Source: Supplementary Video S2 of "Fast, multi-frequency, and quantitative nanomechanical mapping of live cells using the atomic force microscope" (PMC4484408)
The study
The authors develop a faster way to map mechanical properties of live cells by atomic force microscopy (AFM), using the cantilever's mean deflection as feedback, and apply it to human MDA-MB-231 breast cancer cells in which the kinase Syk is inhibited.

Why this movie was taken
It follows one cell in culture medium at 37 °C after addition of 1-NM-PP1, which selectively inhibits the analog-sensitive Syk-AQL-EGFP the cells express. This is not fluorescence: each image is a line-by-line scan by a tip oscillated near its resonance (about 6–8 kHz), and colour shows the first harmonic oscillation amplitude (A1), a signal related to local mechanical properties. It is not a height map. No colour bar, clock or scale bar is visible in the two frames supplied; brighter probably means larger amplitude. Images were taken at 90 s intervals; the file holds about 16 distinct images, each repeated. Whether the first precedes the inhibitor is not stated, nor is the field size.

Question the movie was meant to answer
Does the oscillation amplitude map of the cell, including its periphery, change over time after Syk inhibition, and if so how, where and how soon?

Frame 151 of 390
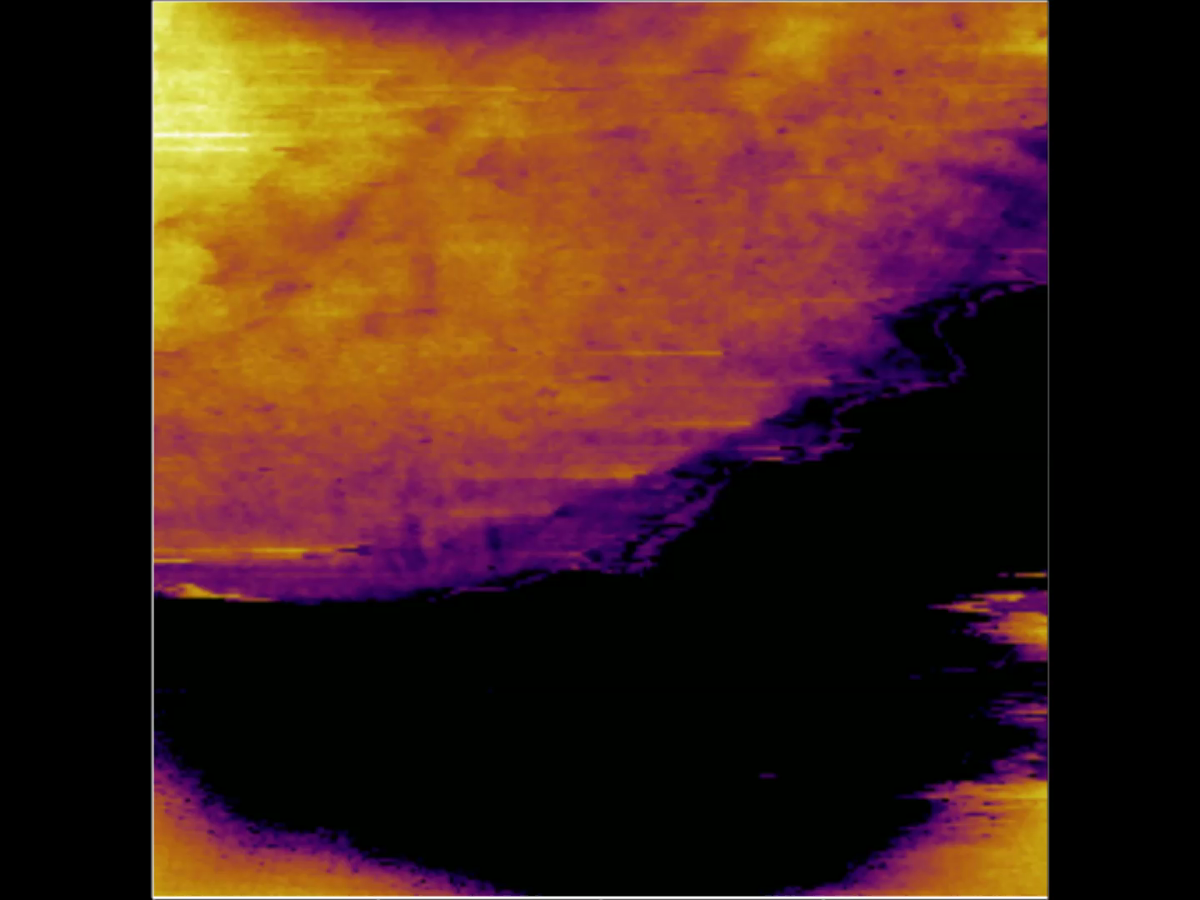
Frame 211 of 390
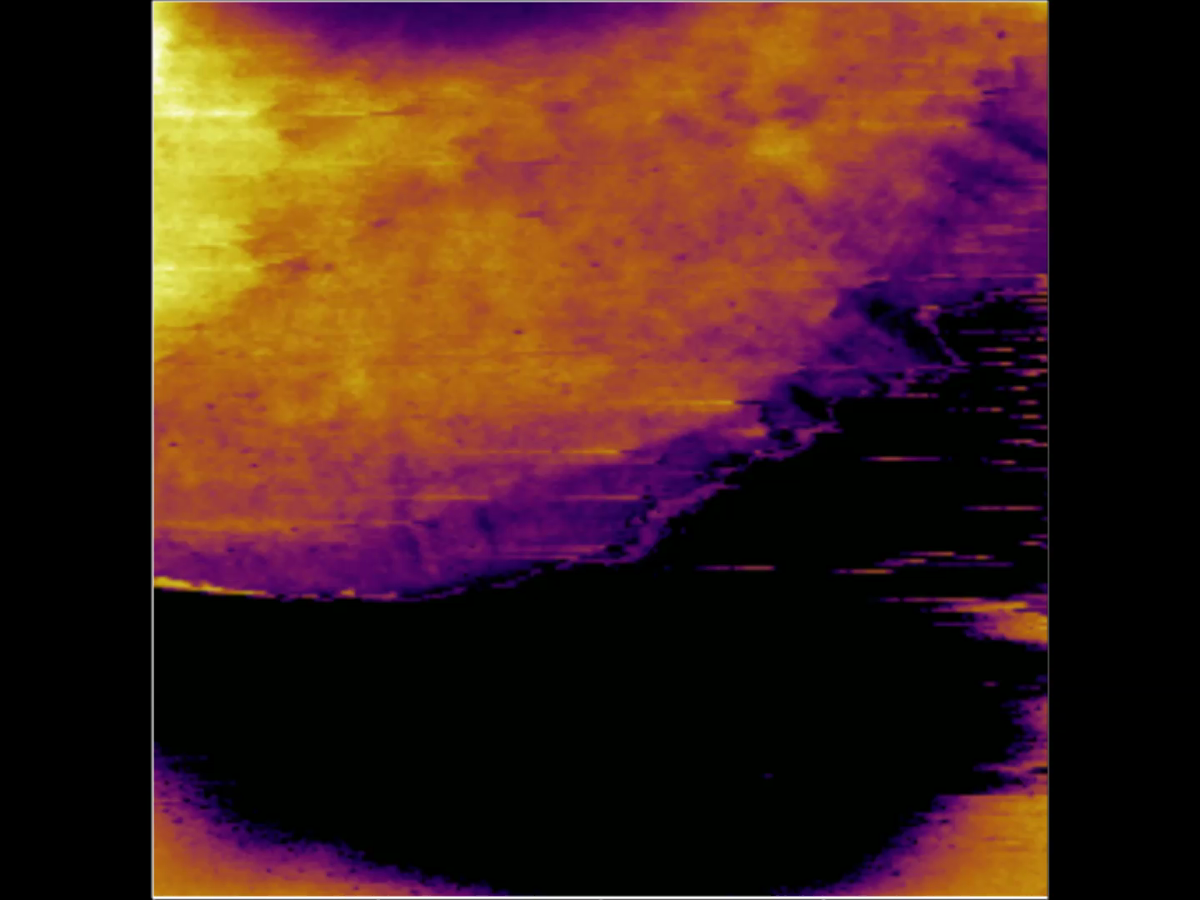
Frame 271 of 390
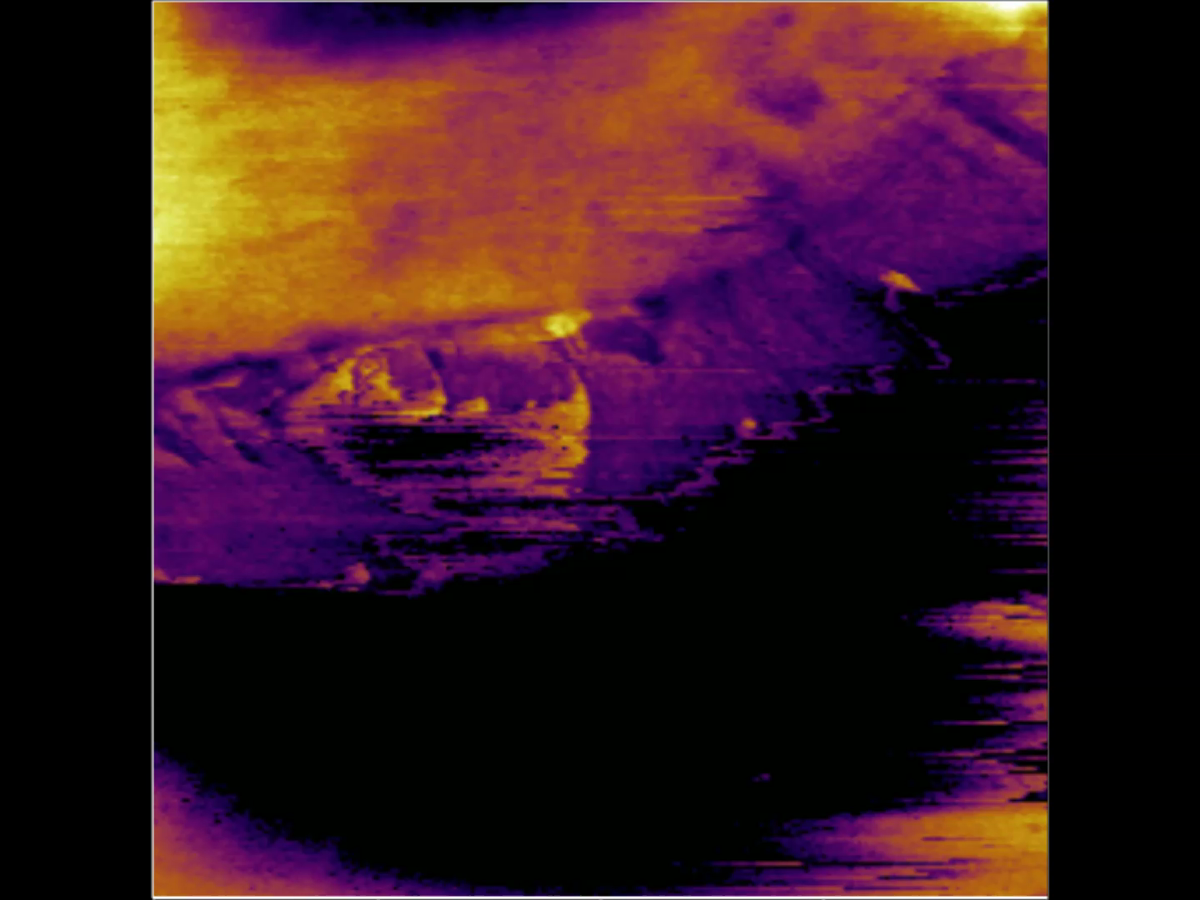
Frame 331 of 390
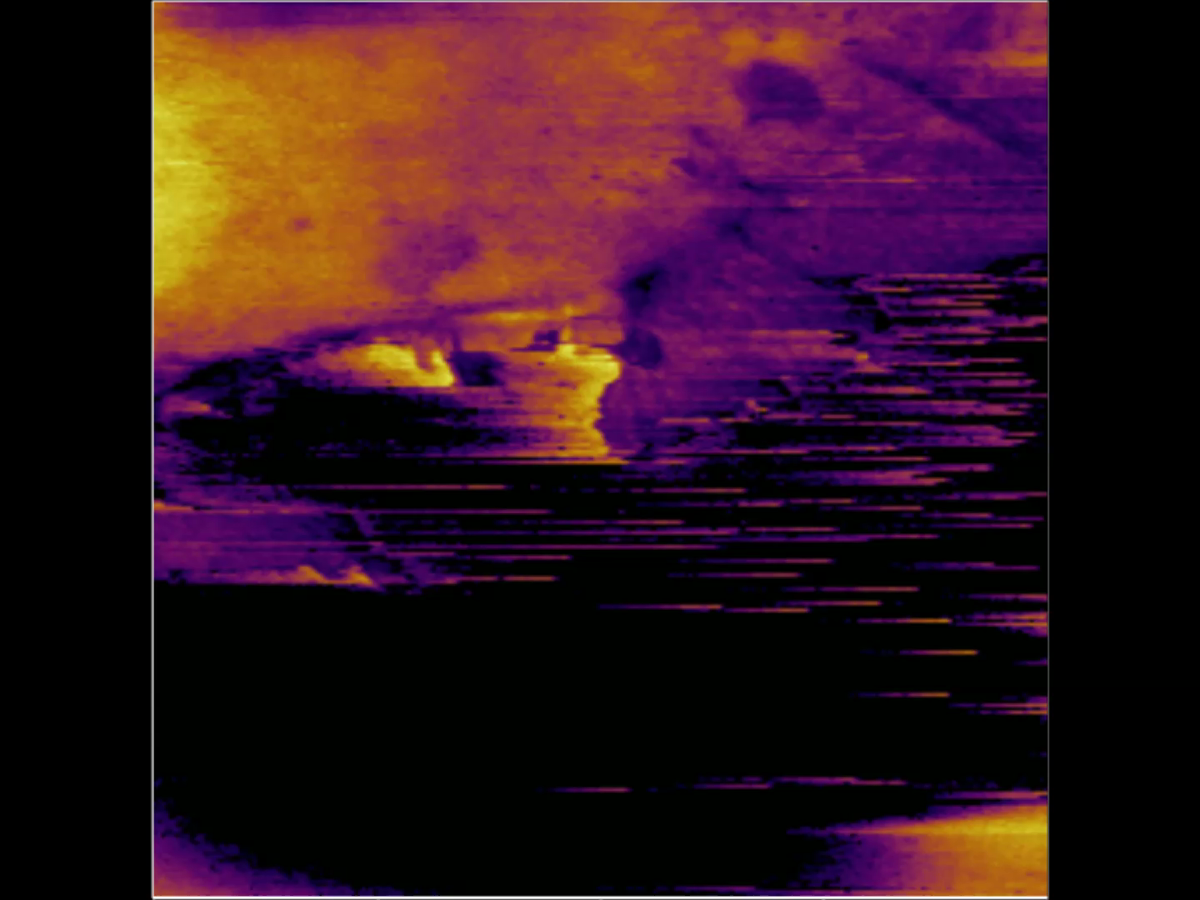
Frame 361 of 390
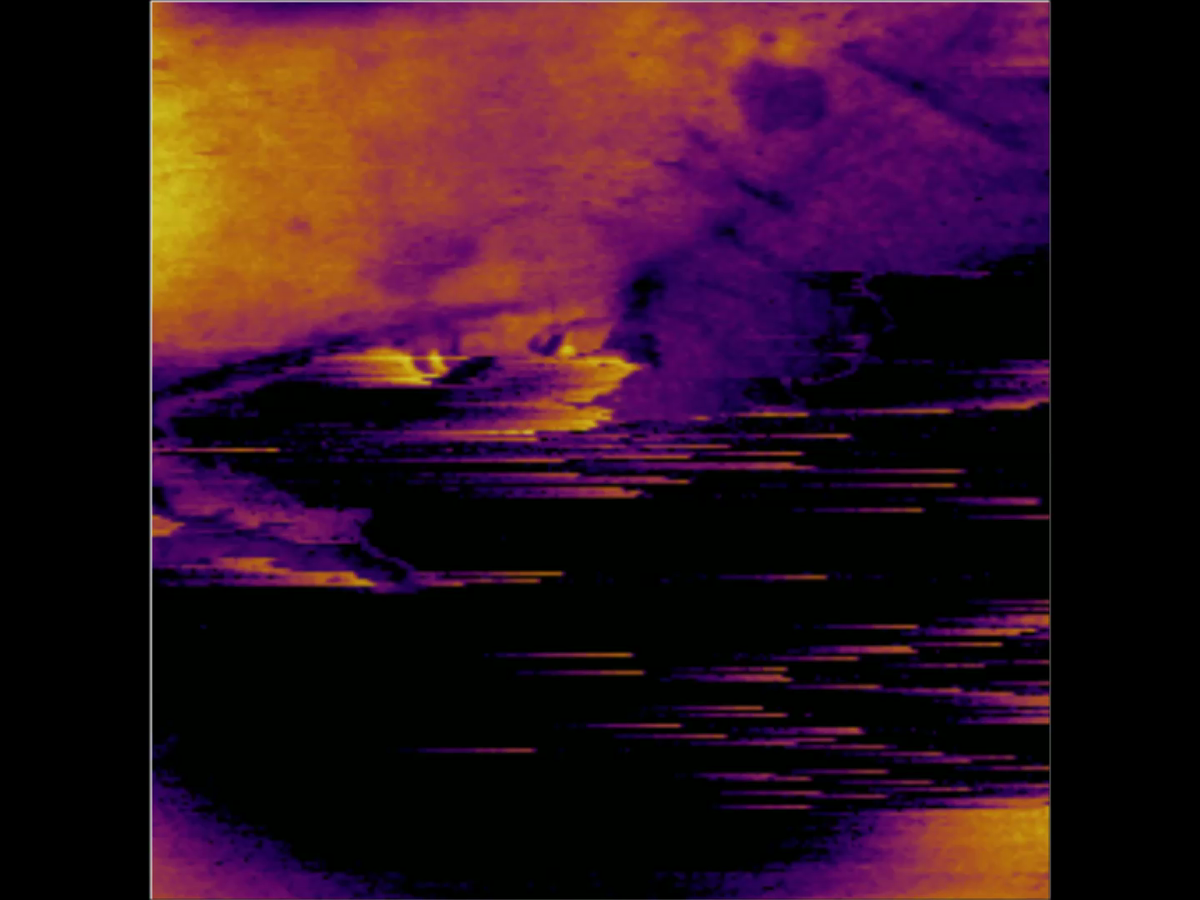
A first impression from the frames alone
The body withdraws in a sudden jump much larger than any earlier step. Earlier steps moved the edge or inner structures by a few percent of the field per scan. Between frames 247 and 271, apparently consecutive scans, the body boundary shifts inward by roughly a fifth of the field (estimated by eye) while the outer edge holds; afterwards it scarcely moves beside the hole. Slow, jump, then arrest looks like threshold failure of anchorage and elastic recoil to a new balance, rather than steady retrograde flow. A kinase inhibitor that acts gradually could still trigger such a threshold. Tip-induced failure would look similar.

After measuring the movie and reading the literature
A cell's soft body abruptly pulls back
In one breast cancer cell scanned after a kinase was blocked, the soft body pulled back about a fifth of the image between two scans roughly 90 seconds apart while its outer rim stayed put, but one movie of one cell touched by a probe cannot show whether the drug, the cell's own tension or the probe caused it.

The cause of this event cannot be decided from the movie: there is one cell, one event, and no unscanned, no-inhibitor or myosin-inhibited control.

The withdrawal itself is real. The thick body of the cell lies at the top of the field and a thin margin is attached below. Frames 247 and 271 are consecutive scans 9 and 10 of thirteen, and the companion movies show no scan between them. In all four left columns measured, the body boundary moved 54 to 56 of 256 rows, after steps of 1 to 5 rows, and then moved 0 to 3 rows per scan. The outer rim moved only 1 to 3 rows. A hole crossed by strands opened between body and rim, and six signals changed together, so this is more than a change of colour, although no height map exists for this cell.

Several measurements limit the claim. The storage-modulus boundary had shifted 29 to 43 rows much earlier, between scans 3 and 4, during a general contrast change, so the step is the largest for amplitude on the left, not for every signal. Two of three right-flank columns moved one scan earlier, and part of the margin kept moving one scan later, so the whole boundary did not jump once and stop. A partly shifted storage boundary in scan 9 looked like an intermediate state, but it fails at other thresholds and in most columns, and scan 5 shows a similar position. A brighter loss-modulus rim in scan 9 remains suggestive.

My best reading is that the margin gave way behind a rim that stayed anchored and the body drew back to new attachments. Tension, adhesion failure and dependence on Syk are inferred. Elastic recoil is not shown: it takes seconds, while scans take 90 s. If the field was 30 to 70 um, the average speed was about 4 to 10 um/min, faster than lamellum flow in other cells, but fast contraction would also fit.

The tip is a serious rival. It pressed at about 1.5 to 2.5 nN, and scan streaks near the edge began just before the tear and grew after it. Earlier scans had more streaks without tearing, so this does not settle it.

The source paper reports rapid edge retraction in another cell (Fig. 6) and, for these movies, moving actin arcs before adhesion release. The passages read do not describe the hole or step. Retraction after adhesion loss is ordinary cell biology; what is left is a measured single-cell detail. Fast optical imaging of unscanned treated cells, with and without myosin inhibition, would test it.

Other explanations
1. Tip-caused rupture as main cause, 0.25. For: contact at about 1.5 to 2.5 nN; streak rows near the right edge go 0, 6, 7, 8, 22 in scans 7 to 11, so they begin before the tear; far-substrate streaks 0 in scans 4 to 10, then 8, 4, 22; single-line A1 glitch at rows 101-102 in scan 9. Against: scans 1 to 3 had more streaks (25, 16, 6 rows) without tearing; no scan-line break marks the event. The storage transition in scan 9 looks level over x 25 to 115, but its fitted slope (-0.116) equals that of scan 10 (-0.114), so this is not evidence either way.
2. Undersampled accelerating contraction, 0.15. For: loss-modulus rim in scan 9, earlier right-flank movement. Against: left A1 boundary moved only 2 to 3 rows in 8->9.
3. Steady retrograde flow alone, under 0.05: arcs did move inward a few rows per scan, but the left shows a 54 to 56 row step then a stop.
4. Contrast change without movement, under 0.05. Storage contrast did shift 29 to 43 rows at 3->4 without a visible tear, so contrast alone can mimic a shift; hole, strands and new A0 edge argue against it at 9->10.
5. Missing scan or drift, under 0.05: shared cut points, left rim fixed within 3 rows.

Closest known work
Nearest: PMC4484408 (opened), the source: same movie, reports arcs then adhesion release. Left as new: only the measured step, the hole behind a standing rim, and the possible order right then left, in one cell. PMC2535565 (opened, passages): lamellipodium flow 0.5 to 7 and lamellum flow 0.05 to 2.5 um/min, rear adhesion breaking as part of migration; no tear of this kind in the passages read. PMC5490010 (opened, passages): holes through thin endothelial cells described as cellular dewetting with an actomyosin cable at the rim; similar picture, different cell and trigger. PMC3086868 and PMC6863396 (not opened; abstracts only): adhesion strength or membrane tension governs retraction.

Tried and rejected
A storage-modulus intermediate state in scan 9 was withdrawn as evidence. At grey 100, only 2 of 8 columns moved a third or more of the way (x 25: 137, 116, 103; x 45: 125, 115, 100 in scans 8, 9, 10); four moved 5 to 6 rows, x 4 moved 0 and x 145 went back 3. At grey 140 and 180 only x 105 clearly shifts. In scan 5 the same boundary already lay at 121 and 119 for x 25 and 45, then went back, so scan 9 is not clearly outside earlier fluctuation. The loss-modulus rim (scan 8 107-121, scan 9 217-226 grey at rows 115-124, x 10 to 50) remains, but was tabulated only for scans 8 to 11, and a bright band is also seen elsewhere in scan 5. The A0-dark patch at the future hole (37 to 45 in scans 4 to 9 against 66 to 80 on its flank) was measured in a box chosen after seeing the hole, so it is weak. Block-matching drift tests were unreliable at the event. Scan direction and in-scan timing were not resolved. A0 steepest-gradient tracking before scan 10 hops between features. Checks returned nothing and were redone as 16 and 23. Eight searches found no report of this event beyond the source.

